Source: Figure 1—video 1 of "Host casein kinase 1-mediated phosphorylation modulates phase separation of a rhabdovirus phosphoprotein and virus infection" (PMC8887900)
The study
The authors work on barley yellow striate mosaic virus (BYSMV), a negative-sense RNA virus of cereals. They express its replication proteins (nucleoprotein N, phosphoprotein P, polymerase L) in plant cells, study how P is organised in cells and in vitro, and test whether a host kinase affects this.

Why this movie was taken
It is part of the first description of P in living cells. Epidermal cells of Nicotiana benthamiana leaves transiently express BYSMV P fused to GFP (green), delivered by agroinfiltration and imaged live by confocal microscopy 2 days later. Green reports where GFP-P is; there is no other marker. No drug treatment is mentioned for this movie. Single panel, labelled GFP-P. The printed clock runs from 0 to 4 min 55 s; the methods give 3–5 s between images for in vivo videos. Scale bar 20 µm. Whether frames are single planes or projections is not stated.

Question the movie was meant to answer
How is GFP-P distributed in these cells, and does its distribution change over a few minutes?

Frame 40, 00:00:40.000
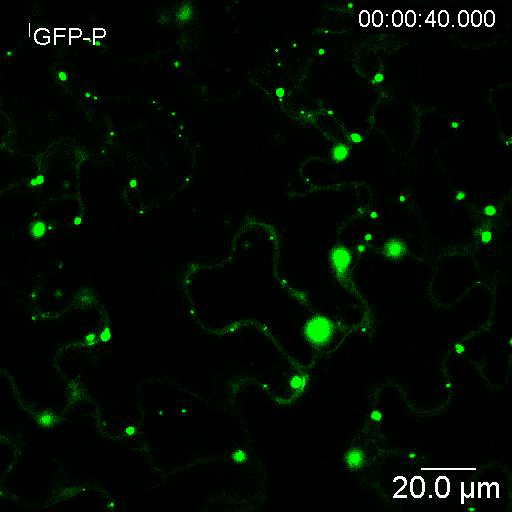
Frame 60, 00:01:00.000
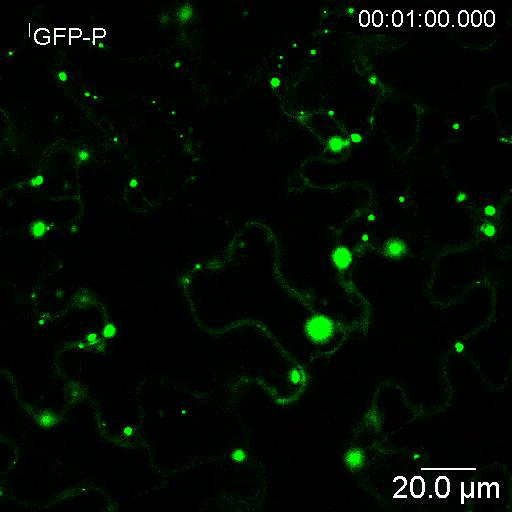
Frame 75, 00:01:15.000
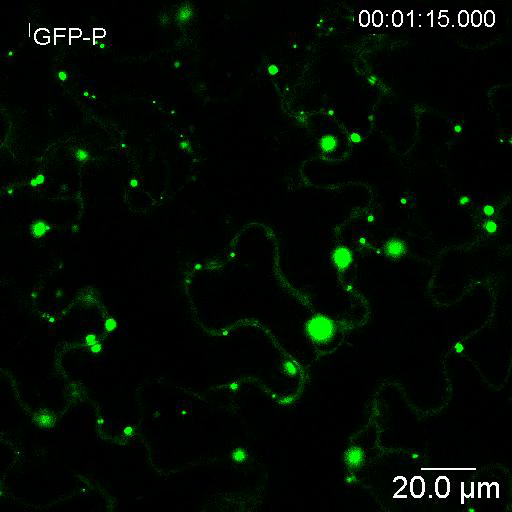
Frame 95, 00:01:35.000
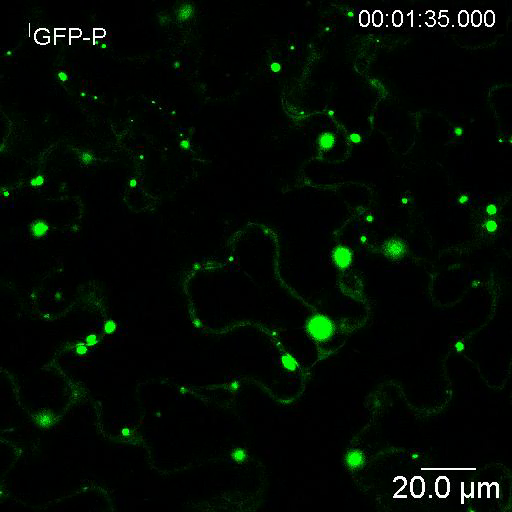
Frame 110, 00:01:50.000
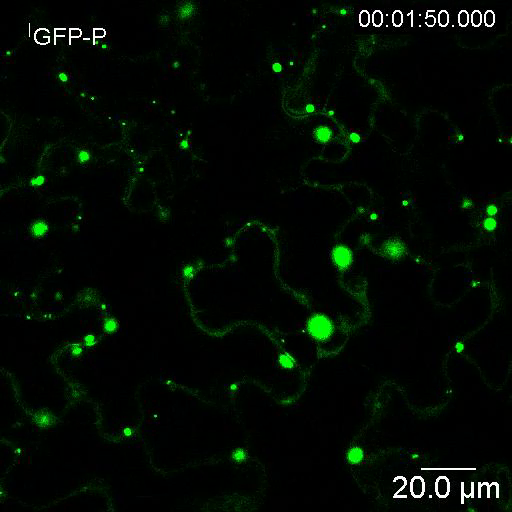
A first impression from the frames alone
A P body breaks up into specks and bars, then into a local haze on the wall where it stopped. Seen: the body creeps down the wall as a sharp round body until about 0:50. It looks smaller and speckled by 1:00-1:05, is a cluster of short bars by about 1:15, and by 1:25-1:50 is a broadened patch brighter than the adjoining cortical cytoplasm. The patch thins by about 1:55. The notes do not describe this. Many other disappearances keep a smooth disc that only widens, whereas this one passes through a fragmented stage and leaves local signal. Inference: it could be disassembly or shear fragmentation of a condensate into the dilute pool. A body turning to another depth, or P squeezed into thin cytoplasm on both sides of a wall, could look similar, and compression may exaggerate the speckle.

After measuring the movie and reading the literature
A dimming viral droplet only appears to crumble
One droplet of a plant-virus protein at a cell edge fades over about a minute and looks grainy on the way, but it stays in one piece until it is dim and most of its lost light does not reappear nearby, so leaving the focal plane is more likely than breaking apart, although this single-plane-like movie cannot prove either.

Does one condensate of the viral phosphoprotein fall apart at a cell border, or only seem to? The test that would decide, a z-stack, cannot be run: the file offers one view, clipped at the display maximum and with no other marker. What follows concerns one body.

The dimming is real. A body about 4 µm across reaches a bend in the wall by 50 s, stops and fades, until by 105 s only a faint speck and an arc of cytoplasm are seen.

The 'fragments' are not established. In 9 of 9 images up to 80 s the object is one connected patch at half its peak; raw multiplicity begins at 85 s, when it is dim, and mostly vanishes on light smoothing. Once unclipped, its grain lies at the 64th to 86th percentile of round bodies of like brightness. That is within range but always above the median, and by a second measure it exceeds the few bodies compared. Its pattern also persists partly between images, as it does in a disc that fades plainly. A real internal stripe is therefore possible; separated pieces are not shown. A related virus's body looks grainy but whole when dim after bleaching.

The 'haze' is only partly new. The junction was brightening before the body dimmed, and a speck lay at that spot before the body came. Between 50 and 115 s the neighbourhood loses about 42% of its signal while the haze box gains far less. Yet from 80 to 95 s the haze gain is about 60% of the core's loss, and such a rise is uncommon elsewhere (about 4% of windows). Partial dispersal stays alive.

Other bodies give mixed support. Of 16 automatically tracked dimmings, 6 regained brightness; this one did not. Only one recovery was checked by eye. A body going out of focus often widens; this one's half-maximum area halved, as did or shrank only 7 of 16. That counts against simple defocus, though a body sliding out so that only its cap is sectioned would shrink.

I infer that it mostly left the optical section along the side wall (about 0.6). Dissolution, fission and internal structure remain possible and their causes are untested.

The paper describes this video as trafficking and fusion, and reports dispersal only under hexanediol or phosphorylation; the figures opened show no such event. A study of another plant rhabdovirus already marks a granule split in the same leaf system, so even a true break-up would be a modest extension. A fast z-stack at lower gain would settle it.

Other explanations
1. Disassembly into the dilute pool (about 0.2). For: from 80 to 95 s the core box loses about 2.9k and the haze box gains about 1.8k; the patch joins the body as an arc; half-maximum area shrinks; no return. Against: over 50-115 s most light leaves the neighbourhood, though diffusion could explain that; haze began rising before dimming. Haze rises of 2,300 or more in 35 s occur in 265 of 5916 overlapping windows without bright bodies (about 4%), so such a rise is uncommon, which slightly favours this rival.

2. Deformation or fission by streaming or ER/actin contact (about 0.1). For: the stripe recurs over images (r 0.46-0.72). Against: 1 component in 9 of 9 images to 80 s; no daughter body was seen. No ER, actin or membrane marker in this movie, so untested.

3. Internal structure or a hollow made visible by unclipping (about 0.1). For: a central dip at 65-75 s (130 at centre vs 153 at 1-2 px at 70 s) and the persistent pattern. Against: centring error or noise gives the same in a body of about 10 px.

4. Bleaching: rejected, the whole-field sum rises from 17.5 to 19.1 (×1e5).

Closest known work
Nearest: PMC12366689 (opened, keyword passages): RSMV GFP-P granules in N. benthamiana; its Fig. 1D legend marks fusion and 'granule split'. Same kind of protein and same leaf system; it is a two-granule split, not a fade into haze. Left as new if a break-up were real: only the untreated fade into cytoplasm for BYSMV P, which is not shown here. 
PMC10088059 (opened): ER tubules mark fission sites of P-bodies and stress granules in human cells; has an ER marker. 
PMC10607852 (opened): single-plane versus volume imaging changes readings of influenza condensates; same caution, different virus. 
PMC12101484 (opened): actin-driven motion of plant ARF condensates enhances condensation; no break-up in the passages read. 
PMC5498545 (abstract only): Negri bodies fuse, vanish on hypotonic shock and eject nucleocapsids. 
PMC8887900 (opened): fusion and induced dispersal only.

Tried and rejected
High-pass correlation between images (0.45-0.87) mostly measured the outline; residuals from the mean radial profile were used instead. The texture test in a check mixed in merged objects (this body 0.15-0.24 there), so it was repeated on round objects. Body B's flux trace was discarded because neighbours enter its box. Bleaching rejected. The 5-fold frame duplication does not create the event. Predicted widening on defocus was tested and failed for this body.

